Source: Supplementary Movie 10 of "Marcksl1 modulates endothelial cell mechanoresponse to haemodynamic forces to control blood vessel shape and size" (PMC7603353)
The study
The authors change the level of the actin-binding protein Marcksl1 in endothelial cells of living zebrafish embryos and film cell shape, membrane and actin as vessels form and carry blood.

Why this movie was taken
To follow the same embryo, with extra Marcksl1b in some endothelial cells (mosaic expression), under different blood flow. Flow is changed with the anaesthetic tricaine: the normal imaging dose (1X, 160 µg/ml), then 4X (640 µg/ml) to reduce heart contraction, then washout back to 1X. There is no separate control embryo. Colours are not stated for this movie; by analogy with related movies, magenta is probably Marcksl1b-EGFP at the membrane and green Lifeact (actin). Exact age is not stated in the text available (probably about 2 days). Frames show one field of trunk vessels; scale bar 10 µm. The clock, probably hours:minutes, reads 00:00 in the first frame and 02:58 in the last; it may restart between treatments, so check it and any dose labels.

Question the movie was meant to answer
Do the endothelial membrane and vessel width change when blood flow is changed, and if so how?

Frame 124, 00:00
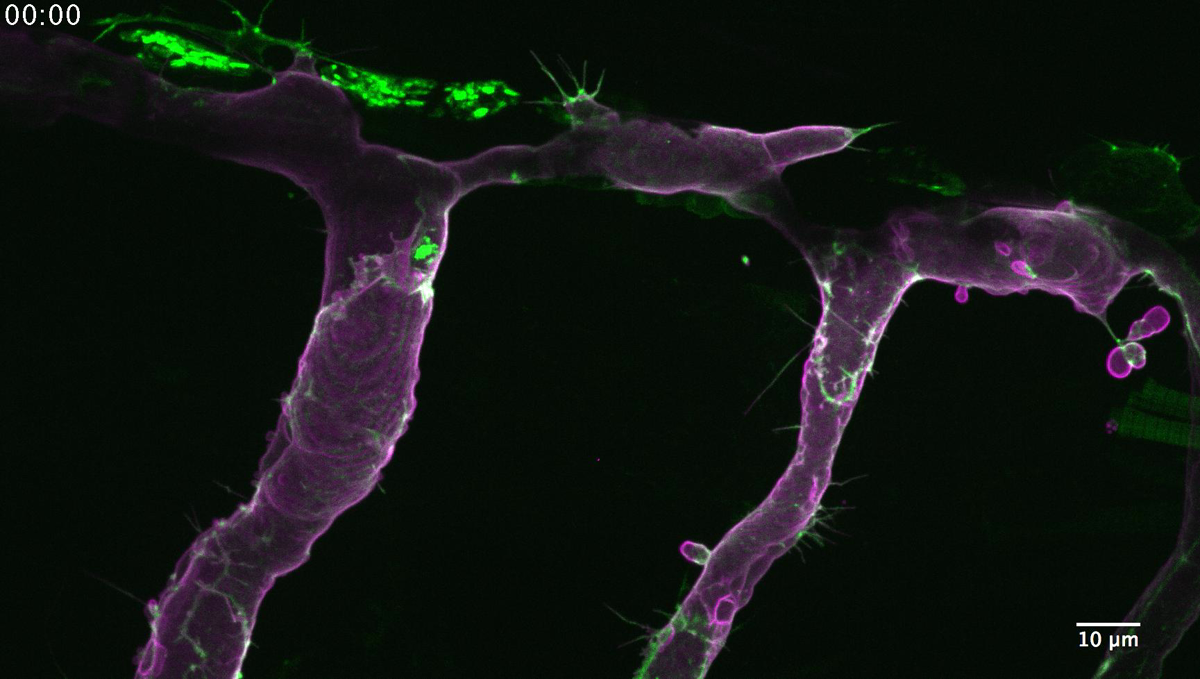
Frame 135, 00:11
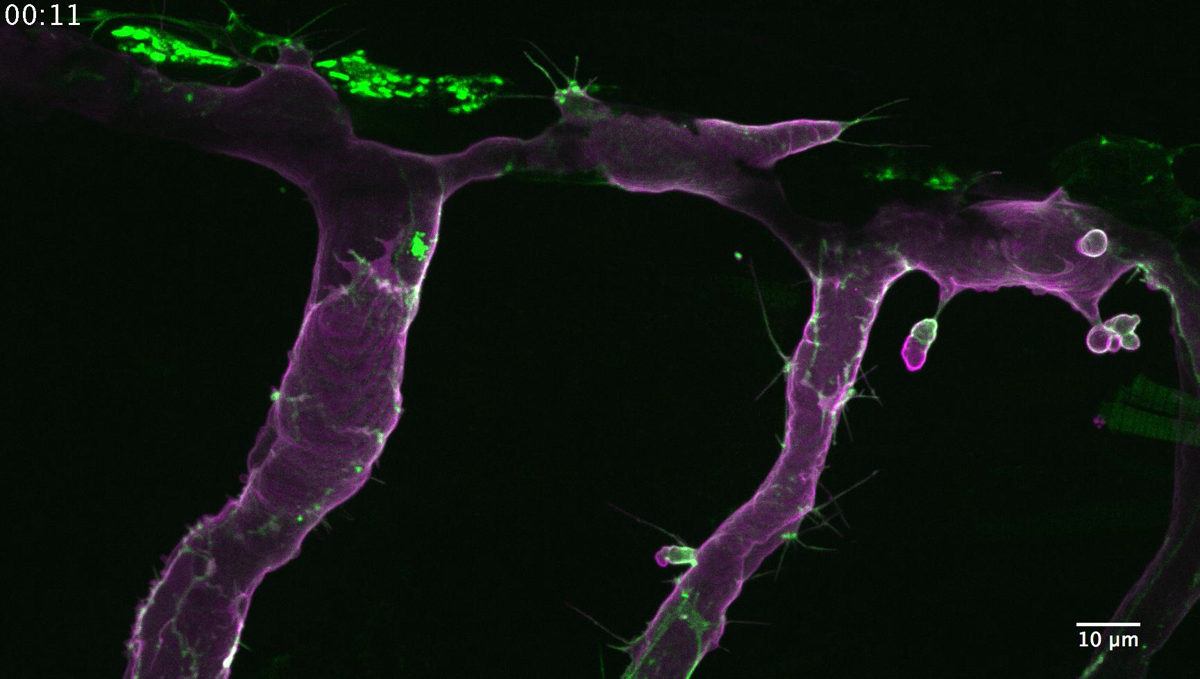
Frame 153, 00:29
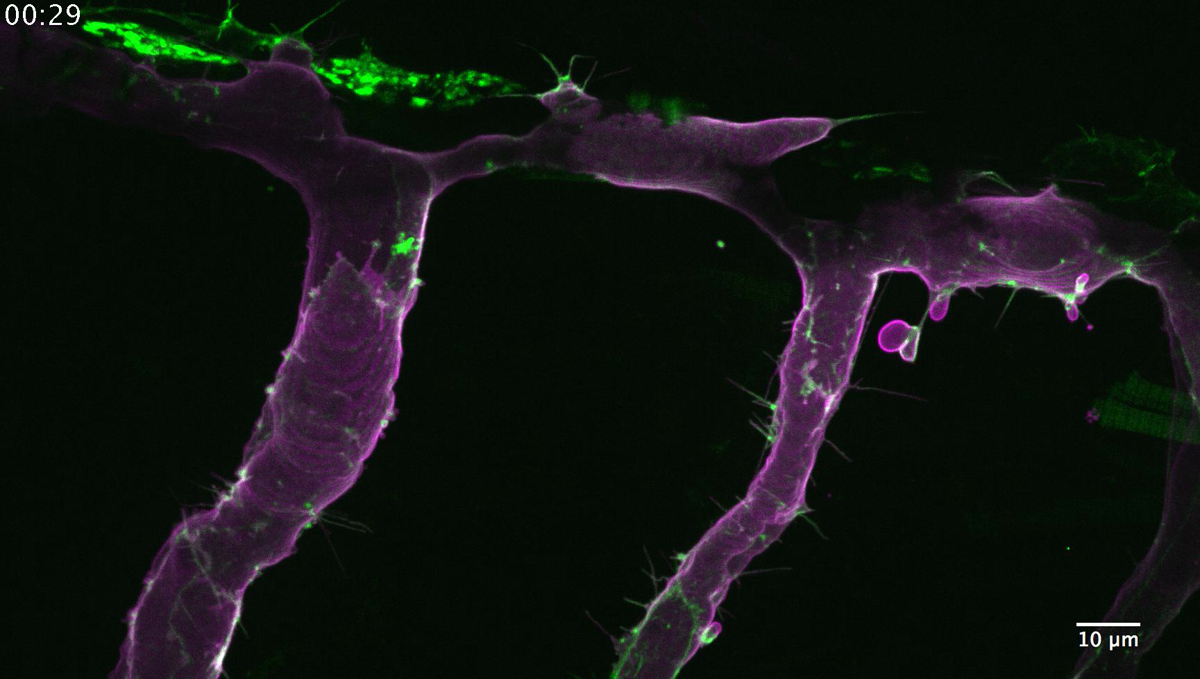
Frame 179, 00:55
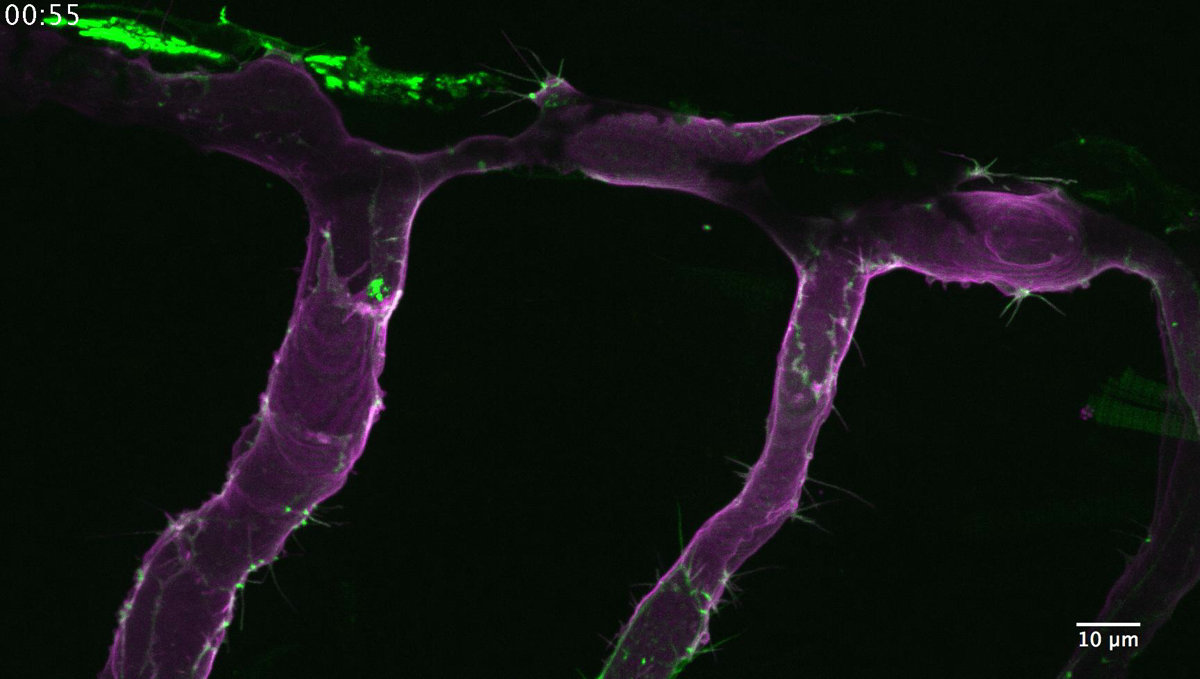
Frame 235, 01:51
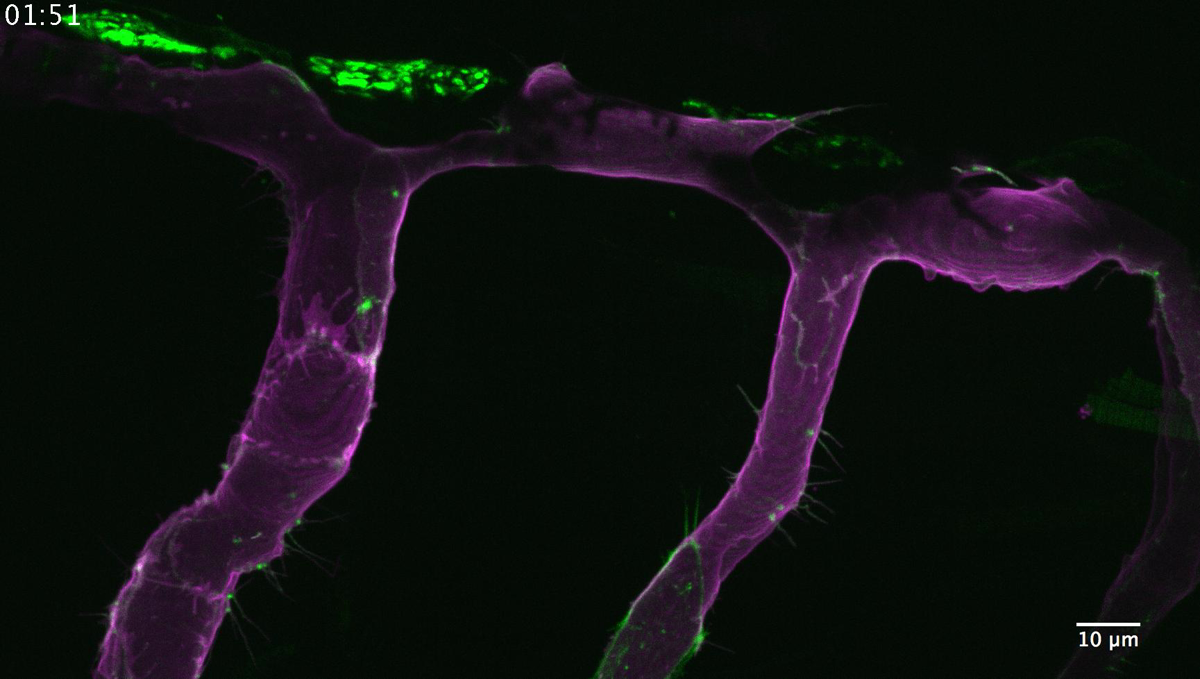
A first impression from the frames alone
The left vessel reverses the relation between Marcksl1b level and width seen in the right vessel. As the Marcksl1b-rich edge moves away from the dorsal vessel, the stretch left behind has visibly weaker Marcksl1b signal but stays wide, about as wide as or wider than the bright stretch below it. In the right vessel, by contrast, the bright stretch is the wide one and the Marcksl1b-poor neighbour is narrow. So local Marcksl1b level alone does not predict local caliber. This natural mosaic comparison weakens the cell-by-cell compliance idea in the summary, or suggests that the wall keeps its caliber after the yielding cell has left.

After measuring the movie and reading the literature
Dim wall stays wide, but comparison is unequal
In one fish vessel the stretch left behind by a Marcksl1b-rich cell edge looks dim but is about 20 µm wide, slightly wider than the bright stretch; yet one of its side walls is very bright and the vessel's wide-then-narrow shape was there from the first frame, so this does not show that the rule seen in the neighbouring vessel is reversed.

Three needed tests cannot be run: 3D cross-sections, a uniform membrane marker and a vessel lacking any rich cell. Everything below is one left and one right vessel in one embryo. The picture described is real; the claim of a reversed rule is not supported.

As a toothed, bright cell edge moves down the left vessel, the face above it is dimmer at its centre and the tube is wider than the wall below, both in 27 of 27 sampled frames (width ratio 1.09 at 4X, 1.17 in washout). In the right vessel the poor stretch is narrower, 0.84 then 0.56 of the bright one, though the two were about equal at frame 235.

The comparison is unequal. The dim stretch has a right flank brighter than that below the edge in 27 of 27 frames (visible). Mean signal across the tube is 0.85-0.87 of the bright part, against 0.49-0.55 in the right vessel. Evidence against my reading: the left flank is dimmer in 27 of 27; at 4X the summed signal is below the bright part in 12 of 12, only 0.70-0.91 against the nearest bright wall. In washout it is 0.90-1.15. So equal total Marcksl1b is plausible in washout, not shown at 4X, and a maximum projection cannot settle either.

Position is the second confound. Measured from the dorsal vessel, the narrowest point lies at 52-57 µm in 44 of 45 frames, from frame 1, and the edge ends near it at 54 µm. The pattern is not rigid, however: the top 15-25 µm widened, partly after the edge had passed. That fits inherited or growing caliber, flow or development equally well.

Third, outer width is not lumen width. In washout a line inside the left wall leaves about 13-14 µm within 20-21 µm at two rows in two frames, where the paper places an apical-bleb arrow (Fig. 7d). Other rows show no consistent fold.

Elsewhere, no moving edge was seen in three other movies. Width did not rise with brightness in Movie 2 (negative in 5 of 5 frames) or Movie 4 (negative in 2 of 4, none in 2 of 4), with rough segmentation. The paper's own data show fluctuation within a rich vessel and overlapping group diameters, so imperfect local prediction is ordinary. It plots width over time for the right vessel only. The nearest independent paper opened, PMC6294260, shows cells replacing one another in intersegmental vessels under flow. What is left is a description of one vessel staying wide while one face changes cover; its mechanism is untested.

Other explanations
A. The wall keeps or extends its caliber after the rich cell leaves (about 12%). For: widths at 30-45 µm hold at about 19-22.5 µm from frame 284 to 443, and 15-25 µm even widens. Against: a rich flank remains in 27/27 frames; no vessel without a rich cell; widening could be flow or growth.
B. Marcksl1b level does not control caliber, breaking the cell-by-cell idea (about 8%). For: left rank correlations run from +0.47 to -0.41; in Movie 2 width and brightness are negatively related in 5/5 frames, in Movie 4 in 2/4 with 2/4 showing no relation. Against: the right vessel follows the rule (n=1); paper's group means rise (Fig. 2, Supplementary Fig. 2), mutant segments are narrower (Fig. 4e). vISV means differ little (11.2 vs 12.3 µm; p=0.977 or 0.0042, bracket not resolved by me).
C. Dilution: wider wall spreads protein thinner (contributory, not exclusive). For: Movie 2. Against: a sharp toothed boundary, i.e. a cell edge; not separately tested.
D. Depth or shading (about 5%). Against: sharp moving boundary, same rows earlier bright. For: the dorsal vessel is visibly shaded.
E. Artery-vein or flow difference between the two vessels: untestable here.

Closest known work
PMC7603353 (source; passages and figures opened): nearest. Same embryo; same that rich cells widen vessels on average and a single rich vessel fluctuates. Differs: no comparison within the left vessel.
PMC6294260 (passages opened): endothelial cells migrate against flow in venous ISVs and displace other cells. Same kind of cell turnover in an ISV; differs: no Marcksl1, no caliber test.
PMC11632009 (passages opened): chimeras show Alk1/Endoglin act cell-autonomously on vein cell size, with secondary flow effects on arteries. Same theme of mosaic identity plus flow; differs in gene and vessels.
PMC11392406 (search abstract only): 3D cell contours and aorta geometry.
Left as new: only the description, in one vessel, of outer width persisting while one face changes cell cover.

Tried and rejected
Rank correlation of width with intensity in the left vessel: sign changes as the edge crosses a standing width pattern, so not evidence of causal reversal. My first statement that left sums are nearly equal was narrowed: it holds in washout, not at 4X against the nearest wall. My first wording of a fixed width pattern was narrowed: the constriction is fixed, the upper 15-25 µm widens. Image rows replaced by distance from the dorsal vessel because of drift. Shading as sole cause rejected (sharp moving boundary). Absolute intensity across segments not used. Right poor stretch after about frame 431 not trusted (green sheet). Ridge hits without a visible line are noise. Movies 4 and 2: some rows mis-segmented by blebs; Movie 6 viewed, not measured. Checks failed on syntax.

